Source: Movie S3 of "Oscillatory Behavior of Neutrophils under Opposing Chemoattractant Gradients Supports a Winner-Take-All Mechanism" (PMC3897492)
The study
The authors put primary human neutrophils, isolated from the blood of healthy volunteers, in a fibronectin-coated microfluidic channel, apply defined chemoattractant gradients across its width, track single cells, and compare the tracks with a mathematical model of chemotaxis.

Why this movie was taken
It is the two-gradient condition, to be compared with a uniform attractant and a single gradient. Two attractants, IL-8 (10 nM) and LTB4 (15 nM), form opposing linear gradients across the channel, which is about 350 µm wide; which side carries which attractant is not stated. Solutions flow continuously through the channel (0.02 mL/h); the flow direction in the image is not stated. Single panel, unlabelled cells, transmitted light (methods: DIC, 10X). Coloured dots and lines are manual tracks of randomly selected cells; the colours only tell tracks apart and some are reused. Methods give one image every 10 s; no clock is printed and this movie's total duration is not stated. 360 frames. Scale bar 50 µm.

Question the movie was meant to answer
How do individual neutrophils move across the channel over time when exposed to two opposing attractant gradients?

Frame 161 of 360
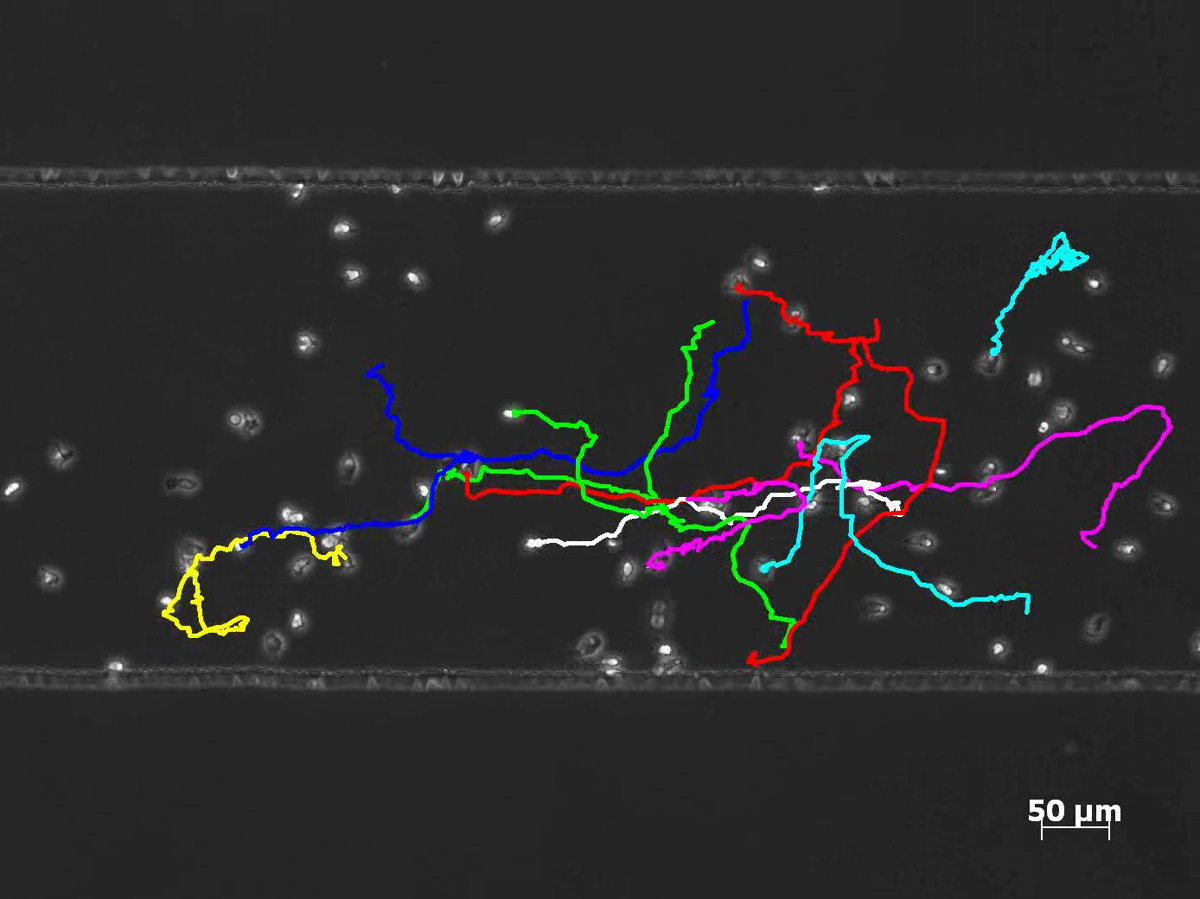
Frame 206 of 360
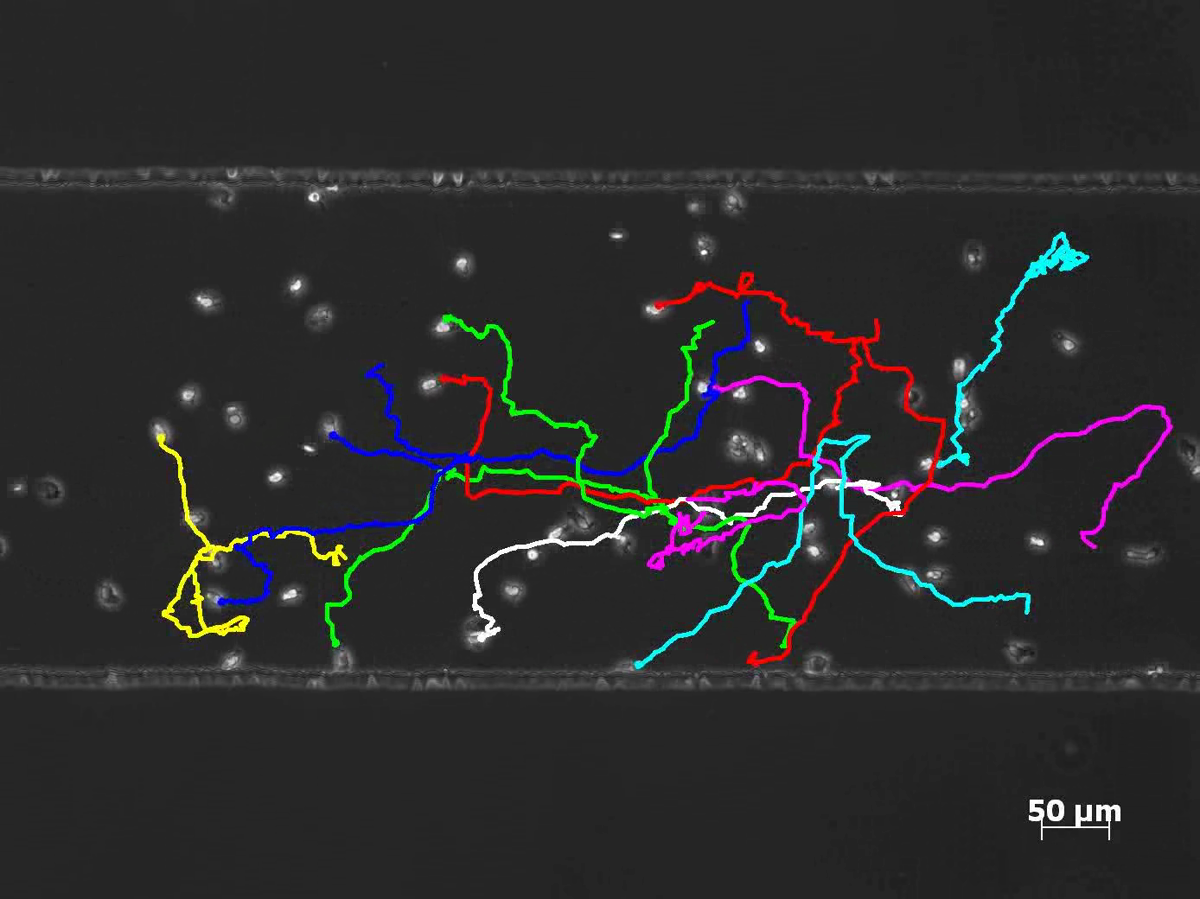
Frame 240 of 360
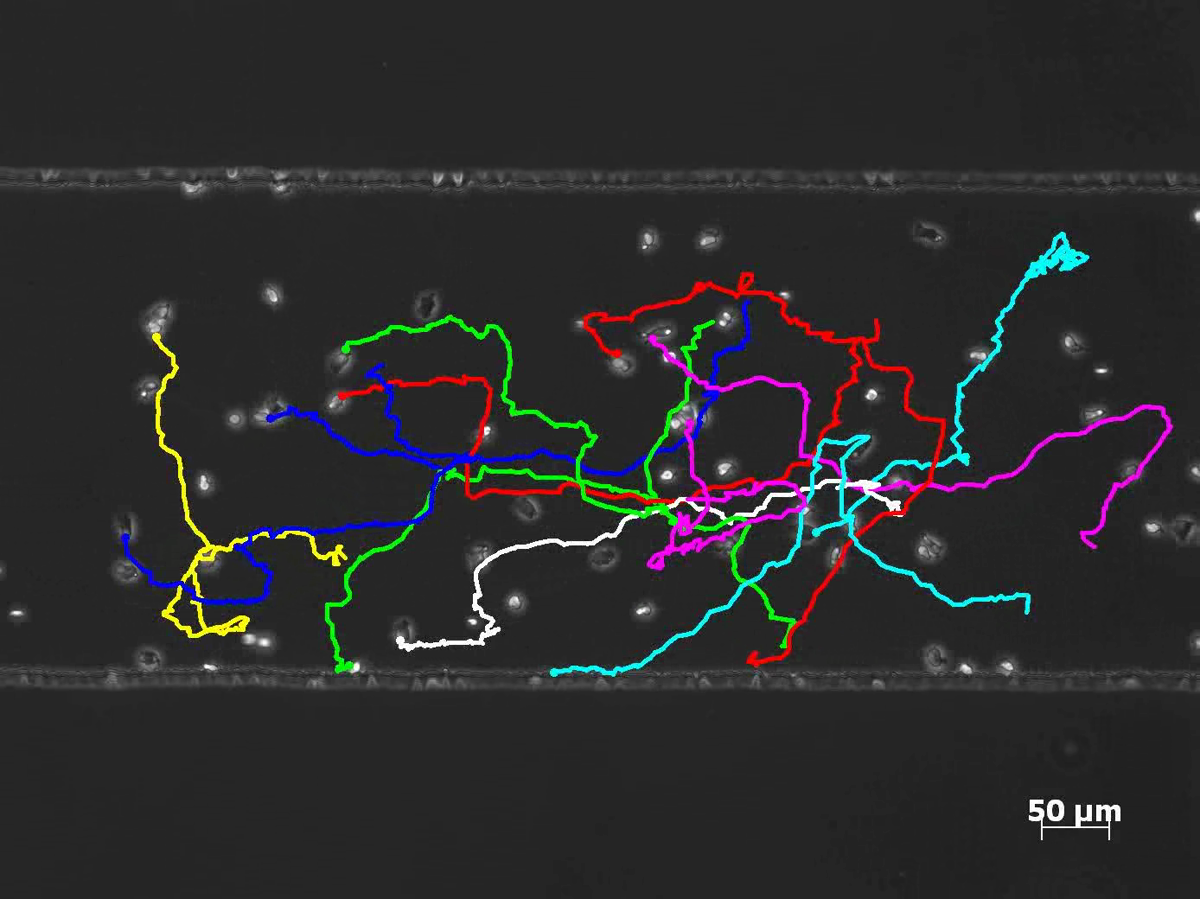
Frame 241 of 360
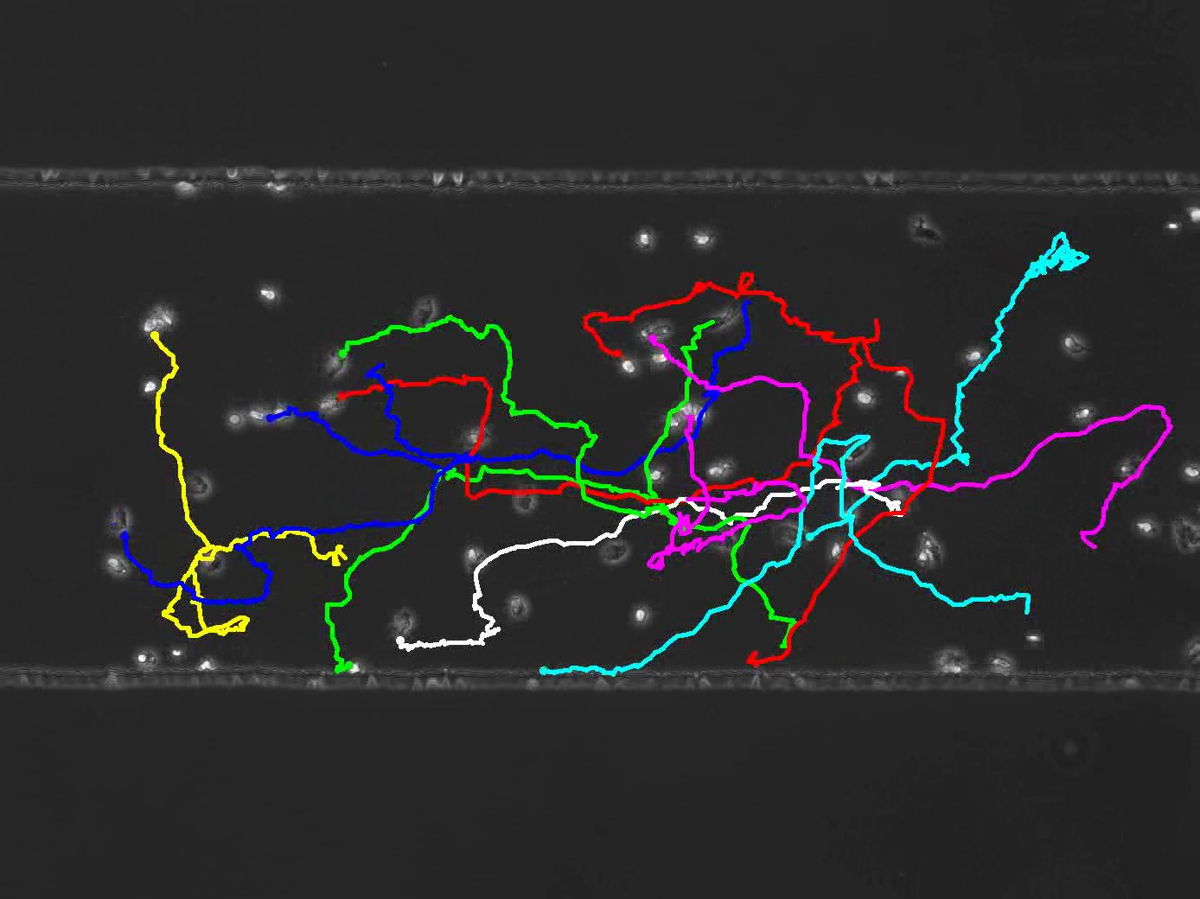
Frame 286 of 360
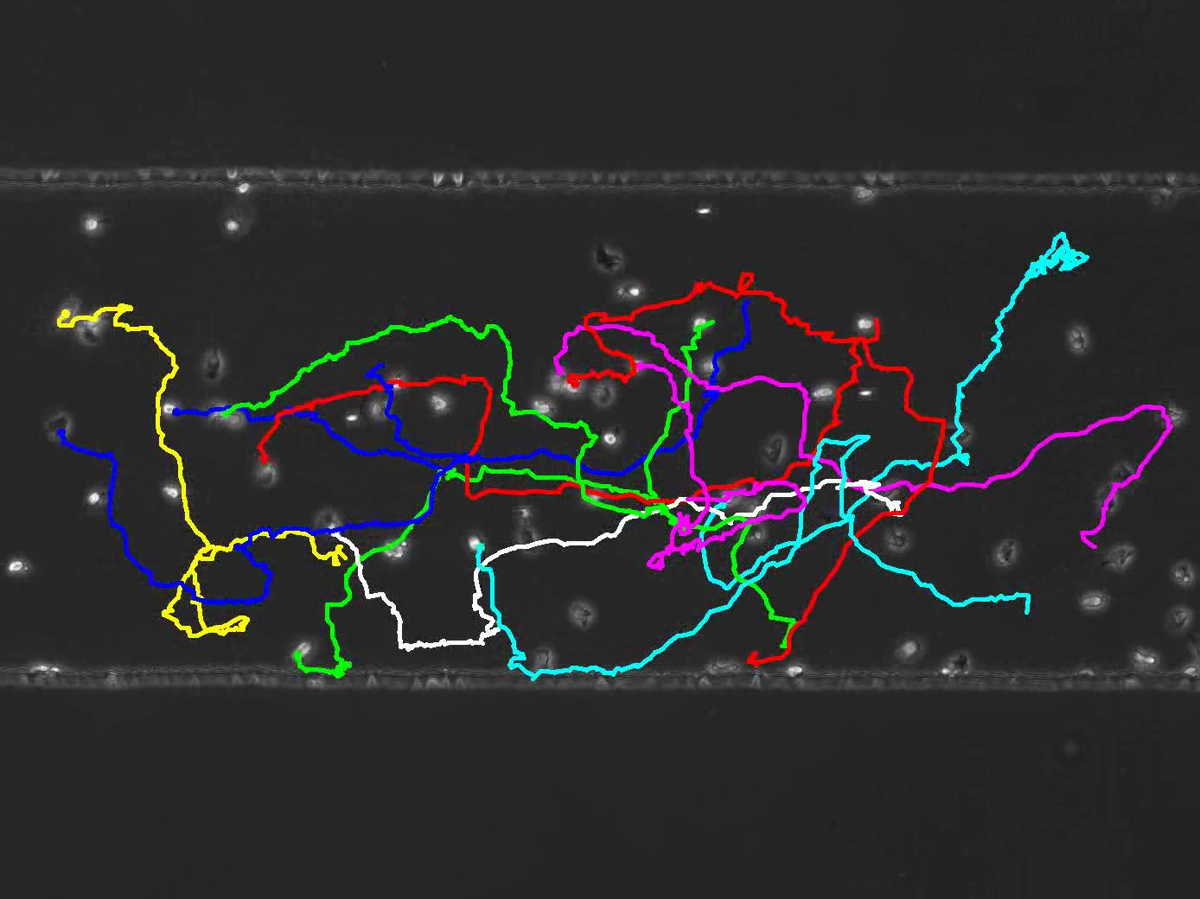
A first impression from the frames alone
Paths look stepped: cells seem to switch between crossing the channel and crawling along it, with near right-angle turns. Seen: several tracks consist of fairly straight cross-channel and lengthwise segments joined by sharp turns. One cell crawls lengthwise, drops, slides lengthwise, then climbs. Three others climb from the band and then turn abruptly lengthwise in the upper half, and a left-hand cell climbs almost straight before turning. If chemical cues and a lengthwise bias (probably shear) simply added, smooth oblique paths would be expected. Inference: the front may be controlled by one cue at a time, with the lengthwise bias taking over when the chemotactic drive lapses during receptor switching. Lengthwise segments would then mark moments when a cell reads neither gradient. Established: polarised neutrophils have persistent fronts, which could sharpen turns.

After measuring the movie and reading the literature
White blood cells drift lengthwise; square turns not special
In one movie of human neutrophils between two opposing attractants, cells head along the channel more often than a simple sum of biases predicts, but near-right-angle turns are not over-represented (41 of 300 turns), so the stair-step look does not show cells switching between cues.

What would decide the claim is not available: a movie with flow stopped or reversed, or a signalling readout during turns. The cause of the lengthwise motion is therefore untested. What can be tested is whether the paths are unusually stepped.

The corners are real. One cell, followed in the raw image, crawls left, drops, slides left and climbs. The drawn lines may exaggerate jaggedness.

I tracked detectable cells automatically, ignoring the coloured lines (258 motile fragments here, 61 in uniform attractant, 100 in a single gradient). Headings in the two-gradient movie form one strong pooled peak pointing left, with none straight across. I compared them with a model in which previous heading, lengthwise bias and cross-channel bias add, with biases varying by position and time. Real cells point left more often (0.27 against 0.17), diagonally less often (0.20 against 0.27), and keep straight pieces longer (49 against 45 pixels). But they do not point straight across more often, and right-angle turns are fewer: 41 of 300 turns, 14% against 23% expected, a deficit that persists in the other models. A simulated population made only of steppers is detected by this test, and simulated additive cells are not. A minority of stepping cells could have been missed.

Receptor switching is not needed. The leftward bias appears in three of three movies, including uniform attractant. Stepped tracks are visible in both controls and in published Fig 3A-B. Only 14 lengthwise runs lie between two crossings, 5 of them with reversal; that test is too weak to carry weight.

Several results go against a plain sum. The single-gradient movie has two heading peaks about 45 degrees apart, a slight straight-up excess and a left excess; uniform-attractant segments lean to the axes; an either/or turning model fits slightly better in two movies. The first could mix places and times, and grid effects are not excluded in those two movies.

I favour persistent crawling with a leftward bias, whose strength varies across the channel, plus locally varying chemotaxis. Calling the bias shear is inference. Neutrophils moving mainly along the flow on fibronectin are already reported (PMC11552338). What is left is a lengthwise heading stickier than my model, which may be a lock onto one axis or a bias map that is too coarse. The source paper argues for winner-take-all between attractants from cross-channel position; its Figures S3 and S4 were not opened.

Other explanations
1. First reader's idea: one cue at a time, lengthwise runs marking lapses during receptor switching. About 7%. For: diagonal deficit; either/or turning model slightly better with one more parameter (negative log-likelihood 3901.7 vs 3913.5 S3; 1510.4 vs 1518.9 S2; not calibrated on simulations). Against: no cross-axis excess and no corner excess in S3; a similar pattern with a single attractant. Only 14 left runs flanked by two crossings were found: 5 reverse direction, 9 do not; this test is weak, as it did not flag a simulated reversing population (z 0.5). No receptor or signalling readout exists, so the mechanism is untested.
2. Lengthwise heading lock (flow-linked or polarity) without a second axis. About 35% as a contributor, compatible with the best explanation. For: left excess in S3, also in S2 (there nearer 157 deg). Against: not in S1; could be unmodelled variation of bias.
3. Either/or in a minority of cells or in some zones. About 15%; cannot be excluded. A weak double peak in S3 frames 60-160, y 330-420 and the two S2 peaks were not tested further.
4. Manual-click artefact: not the sole cause, since the raw cell turns and automatic tracks carry the heading signal. It may exaggerate the look: the dots lie a median 11 px from the detected cell centre in 6 matched S3 tracks. The exact-axis click comparison had no isotropic baseline and is inconclusive. In those matched pieces 3 turns of 60-120 deg occur in both manual and automatic paths.
5. Pixel or compression grid: unlikely in S3 (rows mod 8 0.113-0.134; alignment rises with lag), not excluded in S1 and S2, where rows are uneven (0.22, 0.30 in one class).
6. Wall following: not the cause of the S3 heading excess, which remains with wall zones removed.

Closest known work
Nearest opened: PMC11552338 (passages): human neutrophils in flow chambers have flow-related heading distributions; at 200/s on fibronectin, fibrinogen or vWF they move mostly along the flow, and against it near thrombi on collagen, a bias that disappears when flow stops. Same: lengthwise heading bias on fibronectin under flow. Differs: blood and thrombi, no imposed gradient across the channel. Left as new: only the departure from a plain sum when a cross-channel gradient is added.
PMC3897492 (opened; source): winner-take-all between two attractants; same tracks in Fig 3; lengthwise axis not analysed in passages read.
PMC3084714 (word search only, a check, no passages matched): models competing attractant fields.
PMC3444504 (passages): flow-based gradient device with low flow chosen to limit shear; no heading analysis in passages read.
PMC8415421 (abstract only): Dictyostelium migrates directionally in shear flow using chemoattractant signalling.
PMC10503216 (abstract opening only): neutrophil crawling against flow.

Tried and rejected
First cell-detection run returned no output, replaced in a check. Manual-track recovery from coloured tips failed for much of S3, so automatic tracks were used. First-order, heavy-tailed, per-track-bias and smoothed second-order additive nulls: none removed the left excess and none showed a right-angle excess in S3. Brightness jump at frame 26, before the claimed frames; no duplicate frames. Needed but not run: finer bias map, simulated minority of steppers, either/or fit calibrated on simulated additive data, leader-follower analysis. Needed but impossible here: flow stopped or reversed, signalling reporter.

